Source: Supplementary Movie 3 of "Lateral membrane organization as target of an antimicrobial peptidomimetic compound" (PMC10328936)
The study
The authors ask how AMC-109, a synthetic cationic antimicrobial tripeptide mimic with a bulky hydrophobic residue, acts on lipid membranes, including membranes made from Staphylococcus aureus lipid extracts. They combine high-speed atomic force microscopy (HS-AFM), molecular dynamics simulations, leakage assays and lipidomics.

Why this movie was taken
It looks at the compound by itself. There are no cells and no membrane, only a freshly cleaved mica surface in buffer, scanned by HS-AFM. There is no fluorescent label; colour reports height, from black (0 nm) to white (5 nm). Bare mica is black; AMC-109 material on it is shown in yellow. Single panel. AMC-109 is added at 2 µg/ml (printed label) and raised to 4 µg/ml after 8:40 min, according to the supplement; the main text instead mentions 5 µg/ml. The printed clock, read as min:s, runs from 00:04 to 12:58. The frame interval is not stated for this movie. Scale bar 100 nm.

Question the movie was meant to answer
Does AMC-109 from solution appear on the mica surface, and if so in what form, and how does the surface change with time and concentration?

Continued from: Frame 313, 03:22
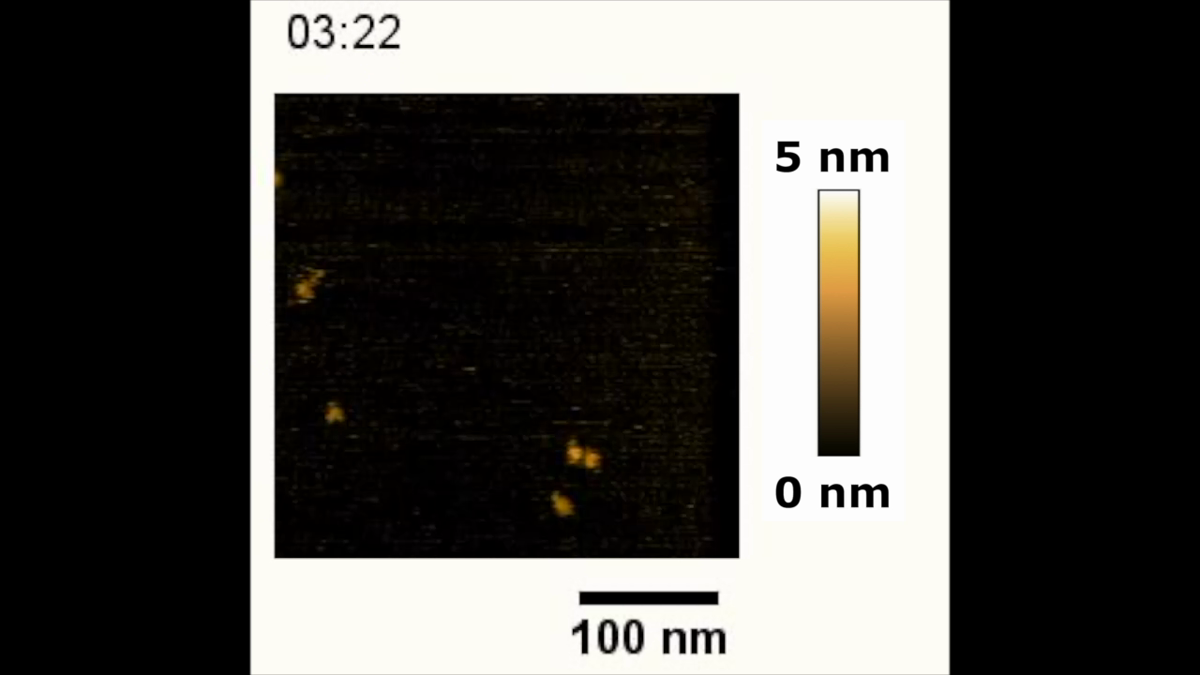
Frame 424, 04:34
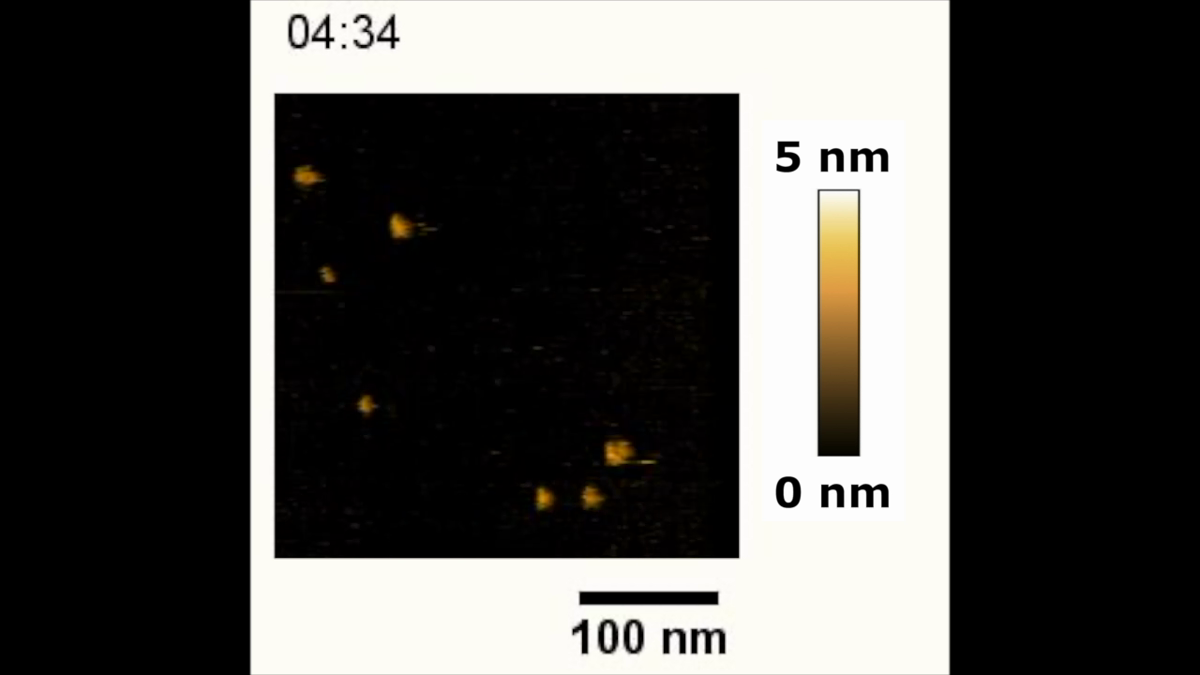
AMC-109 assemblies are slowly accumulating on mica at unchanged 2 µg/ml, because a few new arrivals hold while others keep exchanging: seven separate sites are occupied now, against five at 03:22. The upper-left, lower-left and lower-right particles share a drift of about 20–25 nm. Measured against them, a new assembly seen in the upper left by 03:28 stays put for a full minute. Another appears beside the lower-right group by 04:22 and remains about 35 nm from its neighbour.

Turnover continues elsewhere. Near the centre, one or two mobile particles change spacing and position until 04:10, then are gone by 04:14. A trail of streaks at the upper right at 04:06, spread over many lines, fits a loosely held assembly moving under the scan. The left-middle particle has also come loose: it is about 40 nm from its earlier place by 03:26, back toward it at 03:34, and no longer there at 03:42. Material appears in the same region by 04:14 and shifts by up to 40 nm between scans, so it is either a returning wanderer or a new, equally mobile assembly.

The pair's two lobes, clear until 04:30, are hard to separate now. They may have packed closer, but one scan with a trailing streak cannot establish merging.

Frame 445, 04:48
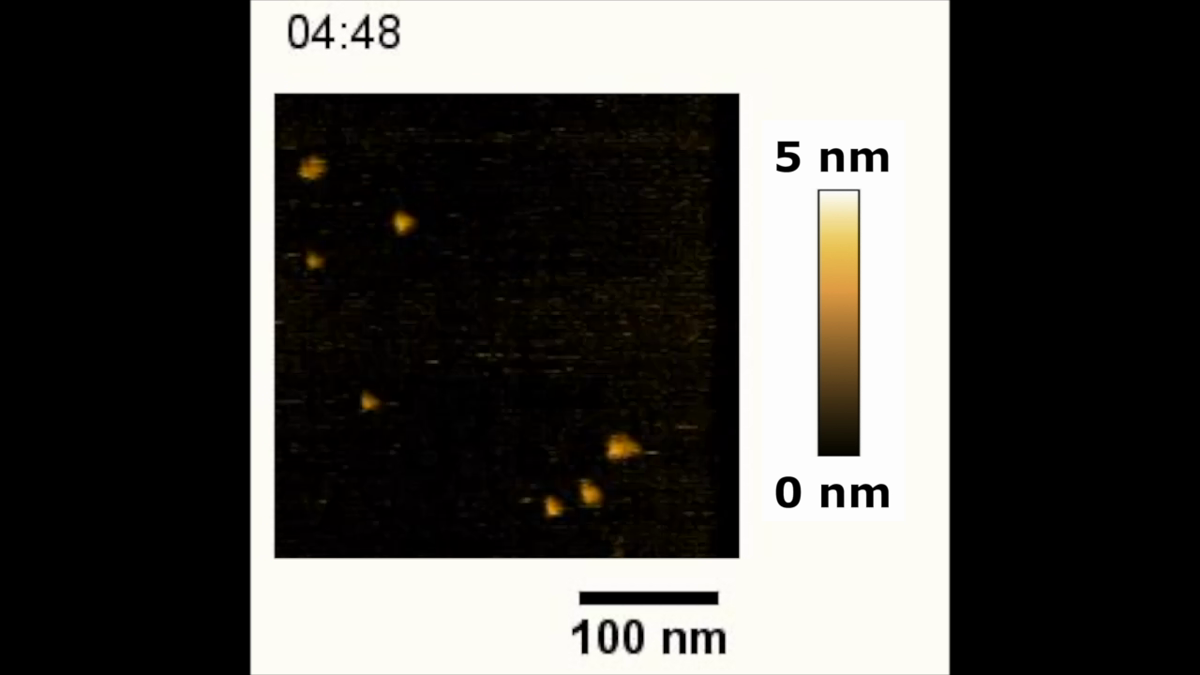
At 2 µg/ml, AMC-109 assemblies are now rearranging on the mica more than accumulating: the same number of sites, seven, is occupied throughout these 14 s. Four of them, including the large lower-right body, share a drift of only about 4 nm.

Against that reference, the left-middle assembly wanders by roughly 10–35 nm between many scans and reverses direction. It breaks into streaks at 04:42, as if moved while scanned, and is compact again at 04:44. If it is one assembly, it is probably hopping while remaining adsorbed.

Of the two small lower-right assemblies, the left one creeps toward its neighbour, from about 36 nm apart near 04:36 to about 28 nm by 04:46–04:48. They stay separate. Diffusion, weak attraction or tip nudging could each close the gap.

The former two-lobed pair remains one broad body, about 20–25 nm wide, without clearly separate lobes. That makes closer packing or fusion more likely than a one-scan effect, though tip broadening could hide a narrow gap.

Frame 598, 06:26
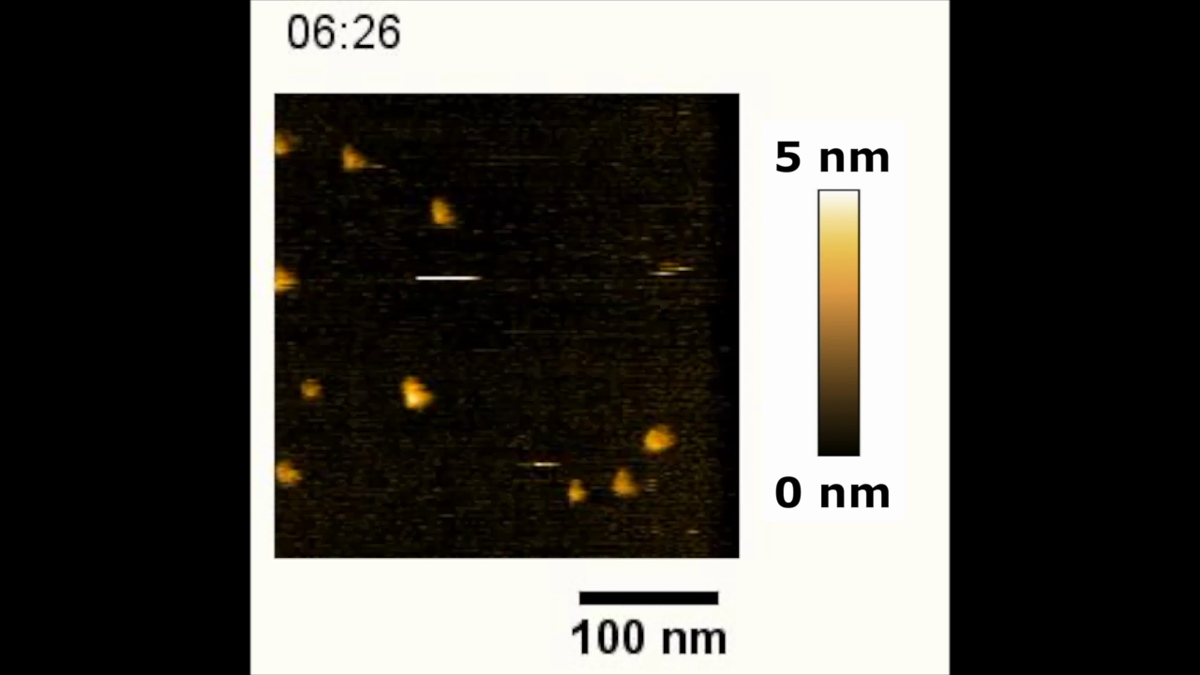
AMC-109 assemblies continue to build up at 2 µg/ml as separate bodies, but more slowly than the rise from seven to ten visible sites suggests. Six earlier ones persist with a shared drift of roughly 25–30 nm, which also carries particles in from beyond the left edge. One small assembly is a true newcomer but not a settled one: it appears toward the left edge at 06:10, shows up 60–70 nm away between 06:12 and 06:20 while its first site stands empty, and an assembly is seen near that first site again from 06:22. A single wanderer or repeated exchange could explain this. The left-middle wanderer of 04:48 is last seen near the upper-left particles about 05:18.

The clearest change is growth of the lower-left particle. Until 06:18 it is about 13 by 16 nm and a little over 2 nm tall. At 06:20, with a small assembly beside it, it is abruptly about 19 by 22 nm and more than 3 nm tall, with an uneven outline. It keeps that size in every scan to 06:26, and its measured volume is roughly tripled, while the upper-centre particle changes little. It has probably captured material, more than one small assembly would supply, and partly stacked it.

The former pair remains a single, rounder body, favouring close packing or fusion. The two small lower-right assemblies separated to about 46 nm by 05:54, then returned to about 35 nm, so their earlier approach now looks more like wandering than attraction. The brightest single-line streak is a brief contact or tip glitch.

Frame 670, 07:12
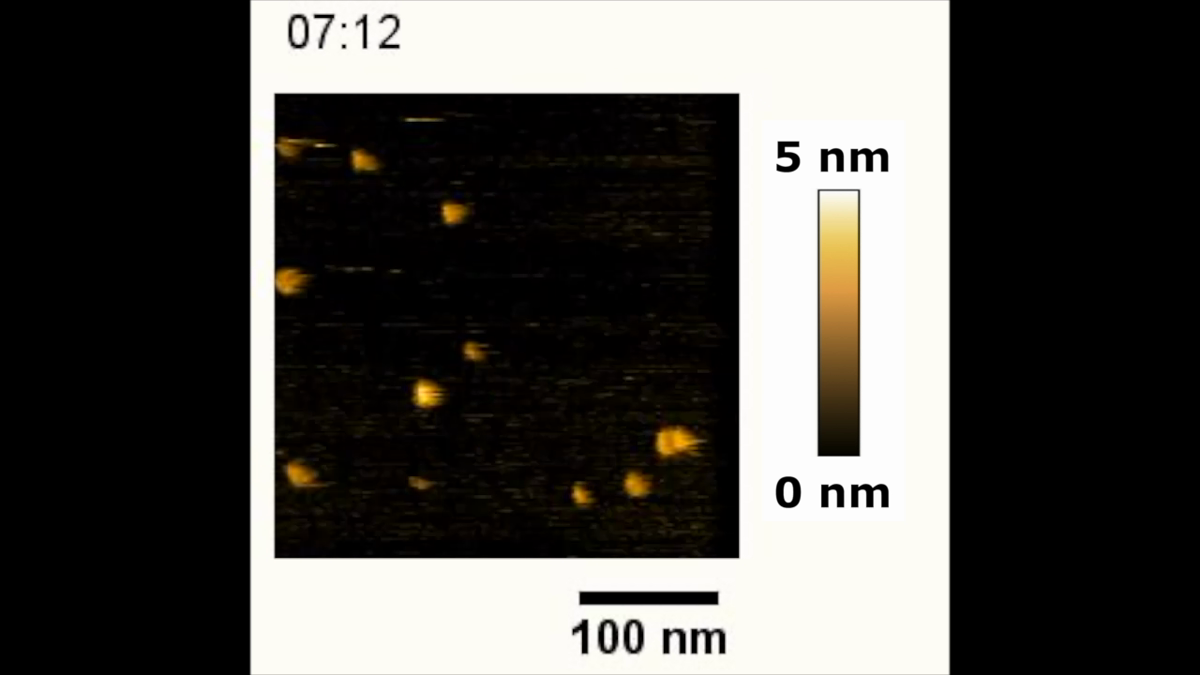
At 2 µg/ml, AMC-109 is approaching a balance on mica: nine assemblies hold over these 46 s, while a smaller mobile group comes, goes and interacts with them. The nine share a drift of only about 10 nm, apart from some local movement. The small newcomer near the left edge is last recognisable at its site at 06:34, after which it jumped about 50 nm or was replaced. A tall, streaky assembly appears on one side of the upper-centre particle at 06:40, is on the other side by 06:44, and is gone by 06:48 without joining it.

The enlarged lower-left body keeps the material it gained. Its elongated, uneven shape lasts until about 06:52. At 06:54 it is rounder and nearly 1 nm lower, with about a fifth less volume, and at 06:56 a streaked assembly lies against it, then disappears. By 07:06 it is again almost 4 nm tall and about 20 nm across, well above the 13 nm it measured before 06:20. A small piece may have been released and replaced, or the body may simply have packed more tightly; the capture as a whole was not reversed.

The large lower-right body stays broader from 06:56, about 30 nm against 24, and may have gained material, although trailing tip response exaggerates its width. The small lower-right pair still fluctuates between about 30 and 42 nm apart, favouring wandering over attraction.

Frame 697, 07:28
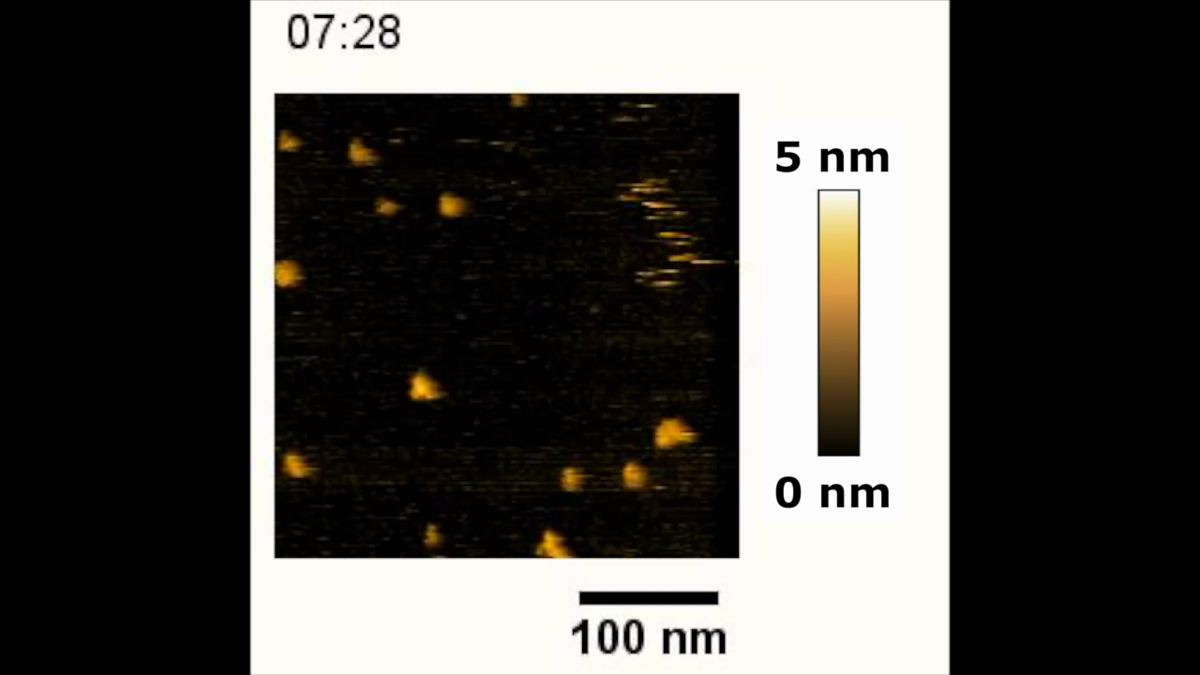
AMC-109 assemblies on mica at 2 µg/ml keep a steady anchored set while the mobile ones become more active around it. The same nine assemblies hold over these 16 s with a shared drift of about 6 nm, and the large lower-right body stays nearly 30 nm wide, which supports the earlier view that it gained material or spread.

By 07:16 the small central particle has gone. A new body appears below the lower-right group by 07:22, then moves roughly 10–15 nm per scan to the bottom edge; it either landed from solution or slid in from outside the view. A small assembly at upper left, if one throughout, jumps about 40 nm, then only about 15 nm.

The streaks at upper right at 07:28 wander sideways over some 80 nm of successive lines, as expected for material moving under the scan, probably with tip pushing. Thirteen visible sites against eleven is a modest rise, since two lie at the edges, so near-balance still fits.

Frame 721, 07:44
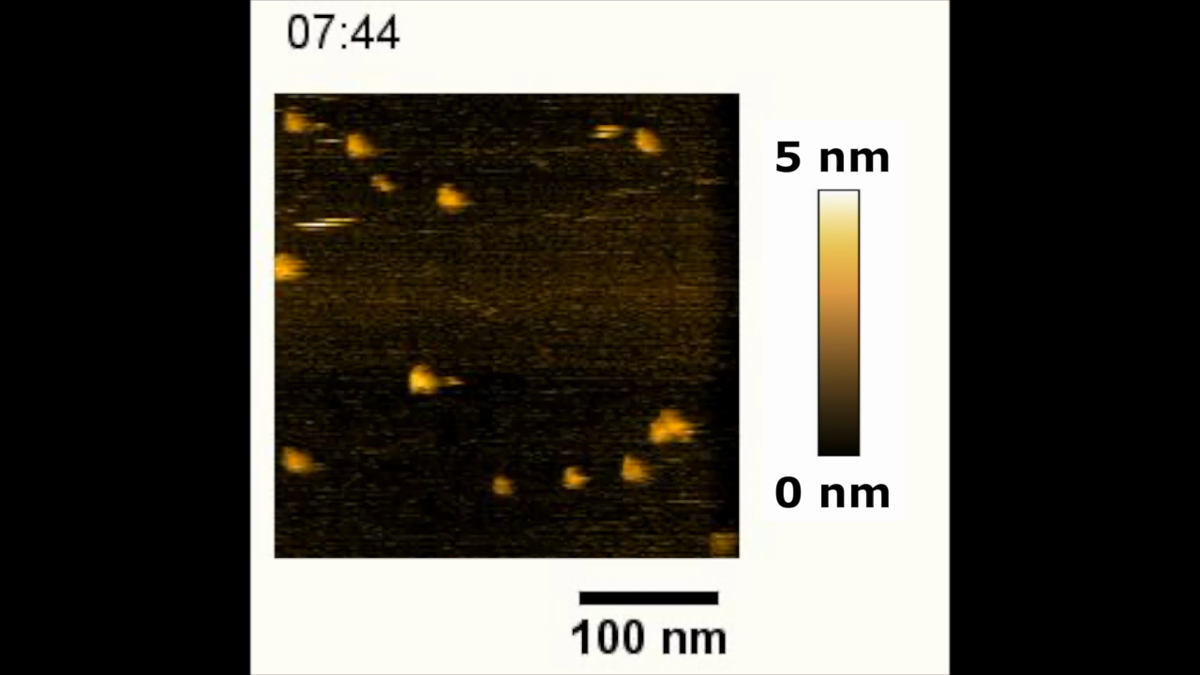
AMC-109 exchanges at 2 µg/ml without net gain: 13 sites are occupied again, but two assemblies settle while others keep moving. Eight of the nine anchored bodies share a drift of about 5 nm.

At upper right, an assembly absent at 07:32 appears by 07:34 and stays within a few nanometres through 07:44. It lies about 35 nm from the nearest end of the streaks seen at 07:28, so it may be that mobile material come to rest, but fresh arrival is equally possible. The small particle near the bottom edge apparently moves about 50 nm, then 14 nm, and holds from 07:34, unless it was replaced. Switching from mobile to held fits assemblies finding better contact with mica.

Other encounters do not last. The large body that slid to the bottom edge at 07:28 is out of view by 07:30. A second assembly beside the upper-left edge particle from 07:34 is gone by 07:42. A visitor of nearly 20 nm, probably the one at the bottom edge from 07:38, lies about 25 nm from the lower-right group at 07:42 and has left by 07:44. The small upper-left particle, if one throughout, wanders roughly 15–60 nm between views.

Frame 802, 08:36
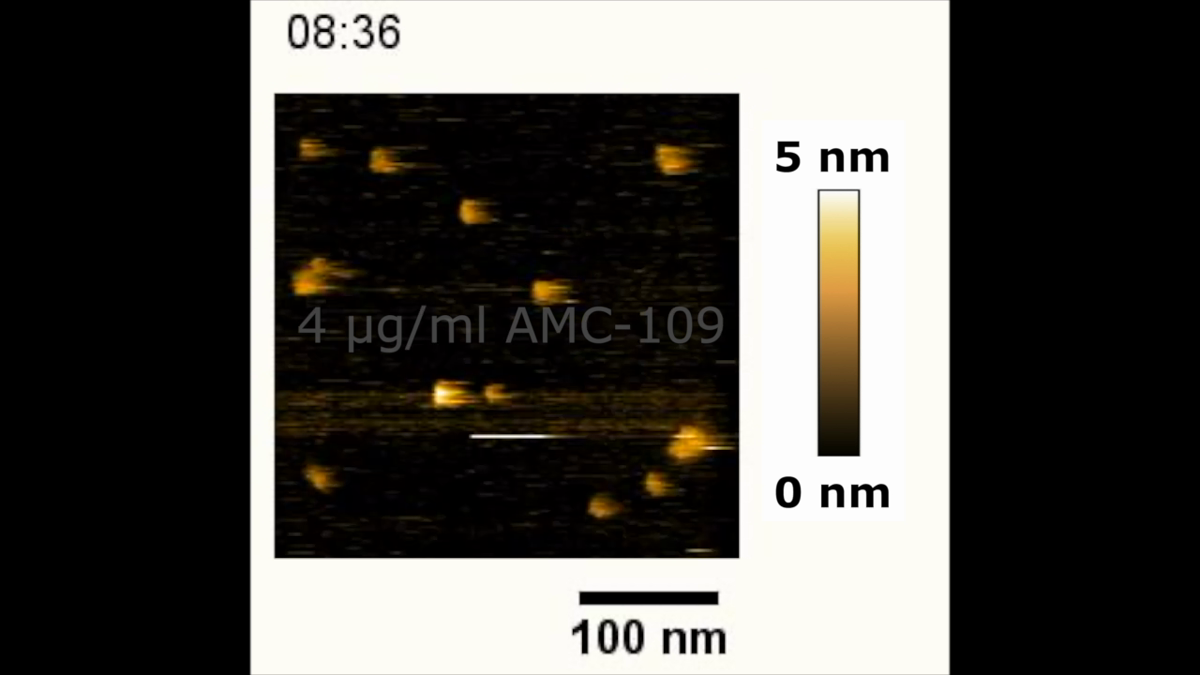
By the time the 4 µg/ml label appears, AMC-109 is still near the balance it reached at 2 µg/ml: 12 sites are occupied, against 13 at 07:44, covering about 2.5% of the mica. The changes before the label belong to exchange at the lower dose, and it is too soon to see an effect of the increase.

The established bodies share a drift of about 20 nm. Near the centre, two mobile assemblies come together around 08:04, and only one is seen from 08:08; they may have joined, or one left. The remaining one moves about 10–20 nm between views and from 08:18 shares the common drift, so a mobile assembly again becomes held. The left-middle body broadens by 08:28 and remains broad, probably having gained a neighbour. By contrast, a taller visitor about 25 nm from the lower-left particle at 08:16–08:18 is gone by 08:20.

Holding can also be lost. The small particle near the bottom, settled since 07:34, starts moving about 08:18 and jumps up to about 30 nm between scans by 08:22–08:28. A similar particle lies beside the lower-right group at 08:32–08:34 and is gone by 08:36. The particle that entered at the lower right corner moved inward by 07:48 and then disappeared. A new small one sits beside the lower-central body. That body reads nearly 4 nm tall, within the range it has shown since it grew at 06:20, so no new gain need be inferred.

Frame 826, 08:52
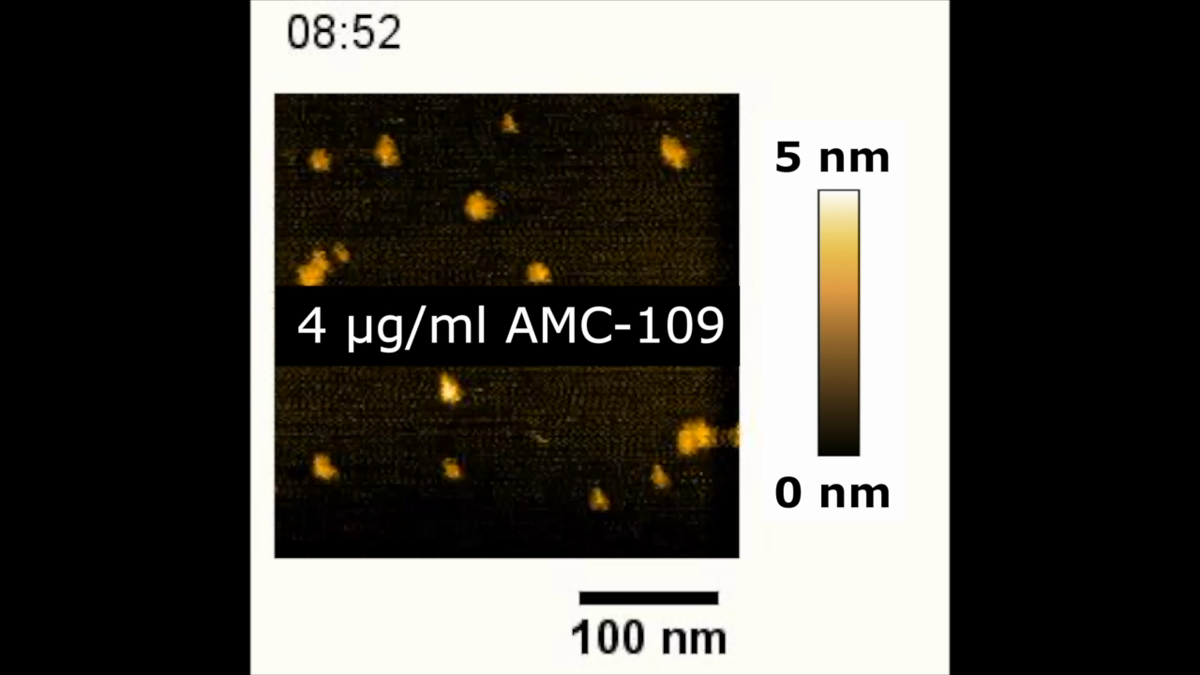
AMC-109 assemblies already on mica largely survive the step to 4 µg/ml, and about 12 s after the switch the surface has gained only a few more, with no film: about 15 distinct bodies against 12. Ten or so established ones keep their arrangement through a shared drift of about 6 nm. From 08:38 to 08:48 whole scans read at the top of the height range, and at 08:40 at zero, so these reflect disturbance during addition, not a layer forming and leaving.

A small assembly near the top edge is new and holds between 08:50 and 08:52. The small neighbour of the lower-central body is missing, while another lies about 55 nm away; it may have moved, or one left and another landed. The left-middle body now resolves into two lobes plus a particle about 25 nm away, supporting a gained neighbour, though sharper tracking may simply separate them better. The lower-central body is still taller than its peers, about 4 nm against 2–2.5 nm, as it has been since it grew at 06:20, so what it gained at the lower dose has been kept through the disturbance. The label hides part of the surface, and this modest rise is not yet a clear dose response.

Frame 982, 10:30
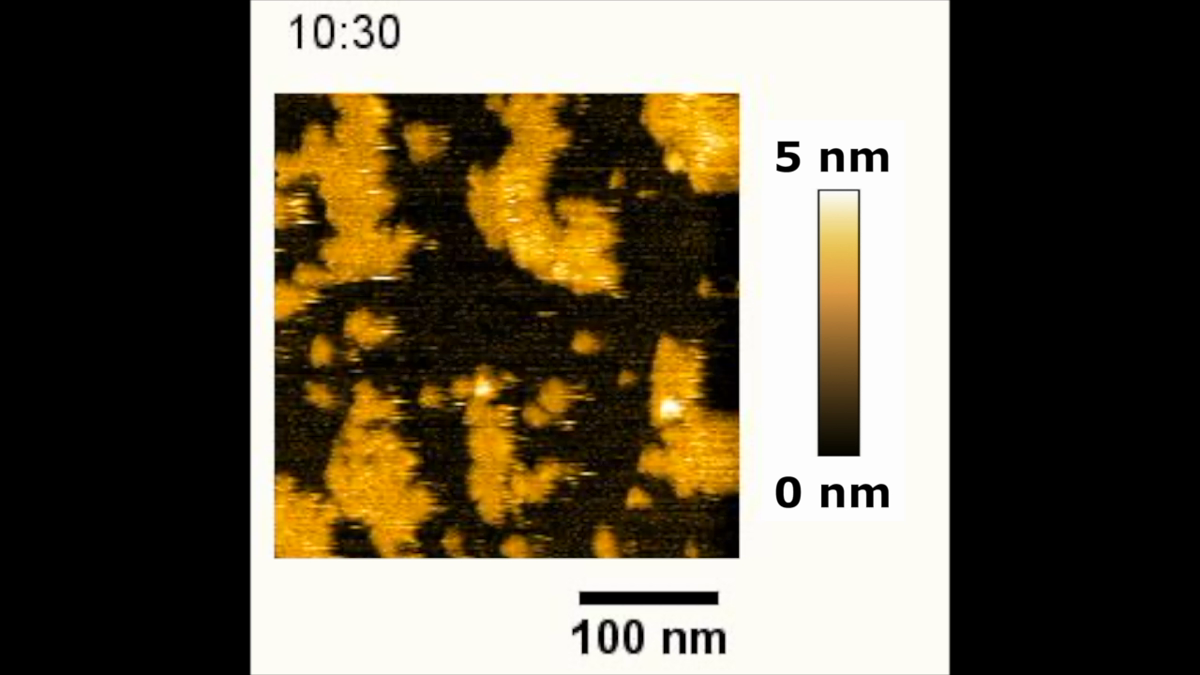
AMC-109 has switched from exchanging at the surface to growing across it: at 4 µg/ml, coverage rises from roughly 3% to a little over a third of the mica as existing assemblies spread into islands. The change is quick. The upper-right body, about 18 nm wide at 08:52, is about 40 nm wide by 09:02, and the upper-centre one roughly doubles to 33 nm by 09:08, within half a minute of the switch. Expansion continues mainly sideways, with most islands staying below 3 nm tall, so material probably adds at their edges rather than stacking. The lobed, ragged borders would fit capture of small assemblies, but single molecules could also join.

Islands also merge. The two in the upper centre nearly touch at 09:40 and are one by 09:50; the two at upper left keep a narrow gap at 10:14 but are joined by 10:18, so any charge repulsion does not prevent contact. Growth is uneven: the tall lower-central body barely widens until 10:14, and new small bodies still land.

Coverage now rises by about 0.25–0.4% of the area per second, against about 0.01% before the switch. That far outpaces the doubled dose and suggests cooperative growth, perhaps past a threshold. The modest rise at 08:52 now looks like the start of this response.

